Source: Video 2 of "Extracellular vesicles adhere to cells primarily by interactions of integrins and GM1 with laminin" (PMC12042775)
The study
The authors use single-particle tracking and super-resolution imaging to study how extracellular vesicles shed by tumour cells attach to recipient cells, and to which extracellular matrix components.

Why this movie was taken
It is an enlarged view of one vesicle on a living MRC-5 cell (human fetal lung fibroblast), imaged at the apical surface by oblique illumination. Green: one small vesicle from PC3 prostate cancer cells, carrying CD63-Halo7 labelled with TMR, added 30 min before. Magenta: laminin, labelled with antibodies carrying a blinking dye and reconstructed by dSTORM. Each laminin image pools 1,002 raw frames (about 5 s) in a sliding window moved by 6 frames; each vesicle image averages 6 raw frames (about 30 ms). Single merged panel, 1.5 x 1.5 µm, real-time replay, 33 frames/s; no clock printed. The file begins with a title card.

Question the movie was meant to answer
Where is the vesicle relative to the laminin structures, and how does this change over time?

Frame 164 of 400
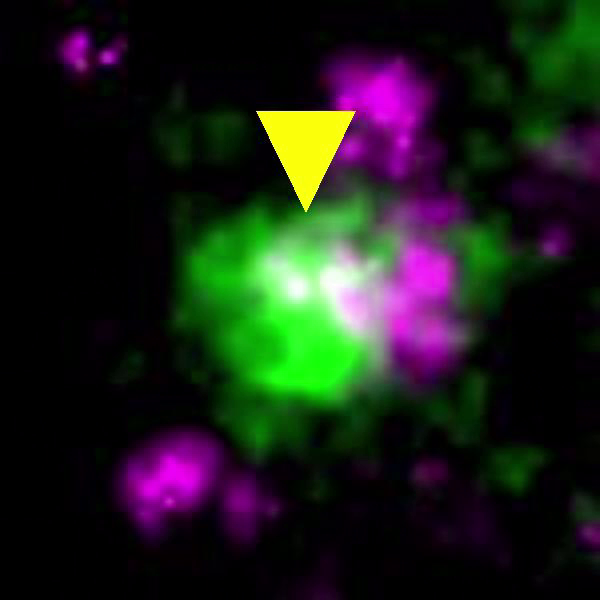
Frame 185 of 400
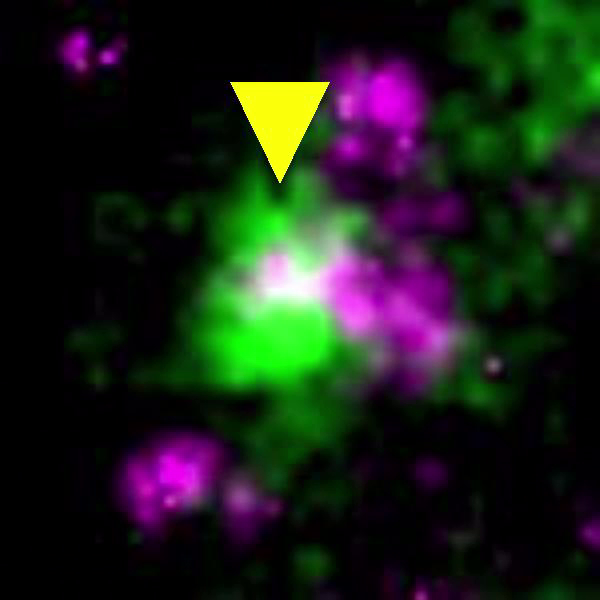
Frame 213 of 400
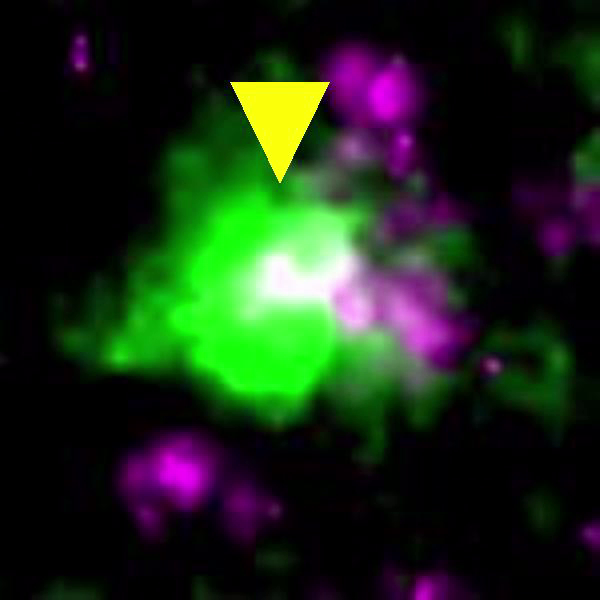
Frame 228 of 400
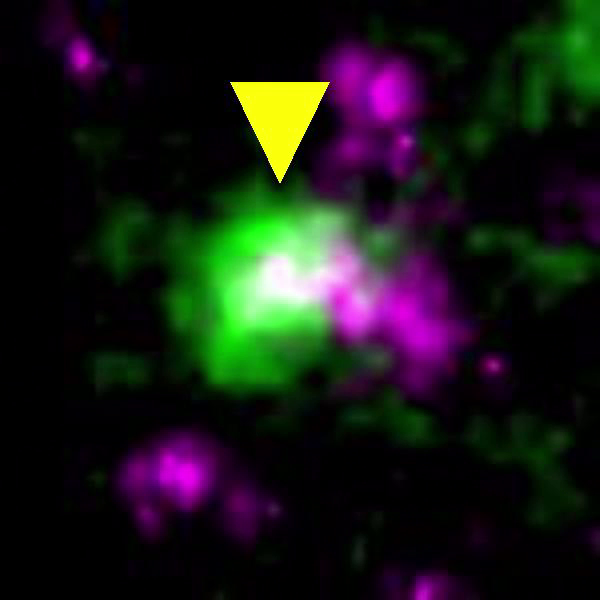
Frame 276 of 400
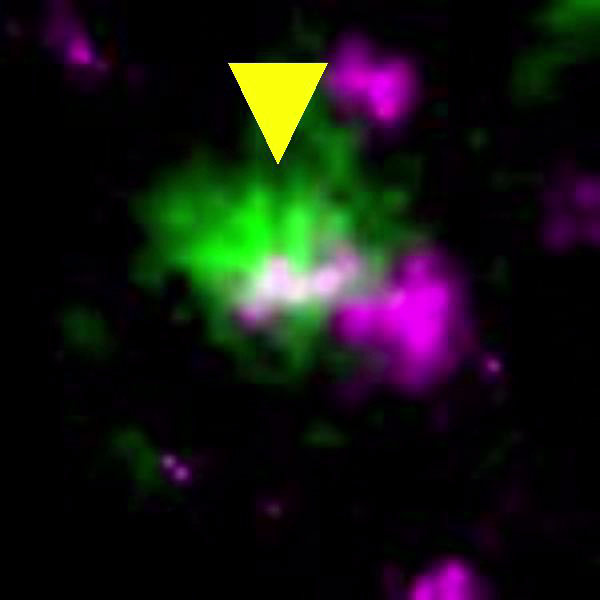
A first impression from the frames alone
Arrest-and-slip: the vesicle nearly stops while it overlaps the arm and drifts faster before and after. Seen: the vesicle shifts by up to about 100 nm in the first second, then its net drift across the arm nearly stalls from about frame 185 to 240 (the arrowhead does not move at all at sampled frames 185-229). It crosses in small steps, then recedes by over 100 nm between about frames 276 and 325. The slow phase falls within the authors' colocalized period. Inference: laminin contact may act as a brake or catch point on a mobile vesicle, with a bond lifetime of a few seconds, rather than as permanent docking. Mobility during contact tests binding better than overlap, because chance overlap should not slow the vesicle.

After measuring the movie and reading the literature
No steady laminin brake on this wandering vesicle
One tumour-cell vesicle slows for about two seconds while touching laminin, but it also moves fast in contact and stalls after the contact label ends, so contact as a whole does not slow it, although a brief hold at the deepest overlap cannot be ruled out.

The tests that would settle this, integrin α6 or β4 blocking and many mobile raw tracks on and off laminin, cannot be run here. What follows concerns one vesicle.

The question is whether a PC3 vesicle brakes on touching laminin on a living fibroblast. The slow stretch is in the pixels: net drift is 59 nm/s in frames 160-184, 21 in 185-240 and 65 in 241-296, by fit or centroid, and synthetic spots with the same masks are recovered without bias. The motionless arrowhead is no evidence, because it is a stepped label frozen while the spot jitters.

Contact as a whole does not slow this vesicle (1 of 1). The authors' contact label runs from about frame 160 to 296 (Fig. 6 E), so both faster phases lie inside it, and a 1 nm/s stall follows it at 309-353. Diffusion is 0.00092 µm²/s in contact and 0.00063 after. A simulated contact-wide brake was this unfavourable in 0 of 1,000 runs, with 81% power; a milder brake was not tried.

A shorter hold at the deepest overlap is unresolved. Local diffusion in 185-240 is lower than a constant-diffusion walk gives (P = 0.035) and fits a full arrest about 6 times better. But the window was chosen after seeing the data. Scanning all windows gives P = 0.20, with only 33% power. The later stall is as unusual (P 0.01-0.04), lies about 50-110 nm from laminin signal until about frame 340, and hints at non-constant mobility. Because laminin is pooled over 5 s, the end of contact is blurred.

The other movies do not support a brake, but weakly. Of 2 vesicles that lose laminin, 0 speed up. A vesicle over 500 nm from fibronectin in Video 3 has equally slow windows. These vesicles are several to 40 times less mobile, so the comparison says little about arrest.

The paper reports slow motion and contact over 4 s and plots distance, not mobility; Fig. 4 counts binding only. The nearest published relative I opened is influenza virus alternating free and confined motion at receptor patches; others are vesicle immobilization in collagen gels and temporary arrest of membrane proteins. Nothing new is established beyond them.

My judgement: wandering that does not follow laminin contact, about 60%; a brief laminin hold, about 22%, remains open. The cause is inferred, not shown.

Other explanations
1. Brief laminin hold limited to deep overlap (185-240), or weak tethering near laminin. About 22%. For: local D; deepest overlap; the second stall is still about 50-110 nm from laminin signal until about frame 340, within the paper's -100 to 150 nm enrichment zone. Against: free drift resumes while still overlapping by about 60-78 nm (frames 241-261); not significant after scan correction, though power is low.
2. Brake acting through the whole contact. About 3%. Fails the simulation at the strength tried (0 of 1,000). 'Catch bond' would need force data; none exist.
3. Laminin-independent anchoring of the membrane, as in temporary arrest of membrane proteins. About 12%. Would explain both stalls; no cytoskeletal channel to test it.
4. Stage drift or tracking artefact. About 3%. The large laminin cluster stays within about 6 nm in y while the vesicle moves about 200 nm, though it is a 5 s pooled image.
Timing caveat for all: laminin is a 5 s pool of blinking dye, and the arm fades late (distance jumps from about 110 to 260 nm near frame 340), so the end of contact is uncertain.

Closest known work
Nearest opened: PMC7371231 (passages): influenza particles alternate free diffusion and confinement, modelled as capture by receptor nanodomains; it notes that free diffusion alone shows apparent confinement. Same: surface particle, pauses at binding patches. Differs: virus and sialic acid, many tracks.
PMC13276562 (passages): same method, vesicles and laminin 'move slowly'; distance only.
PMC11903687 (passages): vesicle tracking and integrin recruitment under vesicles; no braking in passages seen.
PMC11526431 (passages): integrin-dependent immobilization of vesicles in collagen I gels; no cell surface.
PMC5691105 (passages): temporary arrest of membrane proteins for seconds.
PMC5364544 (abstract only): limits of inferring binding from tracks.
Left as new: nothing established; only an untested possible hold of one vesicle at deep laminin overlap.

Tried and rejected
Arrowhead as evidence: rejected, one position in 185-233. Change points 187, 242 and 340: none within 25 frames of a label switch (about 160 and 296). Speed-distance correlation: weak, autocorrelated. Contact-wide brake simulation: rejected at the strength tried. Short-arrest scan: negative but underpowered. Masking or saturation bias: none on synthetic spots. Earlier statement that Video 1 B_left is always 400 nm from laminin: corrected with a wider window. Video 1 D_mid not trackable, Video 4 particles not used: dim and noisy, or overlapping collagen later.

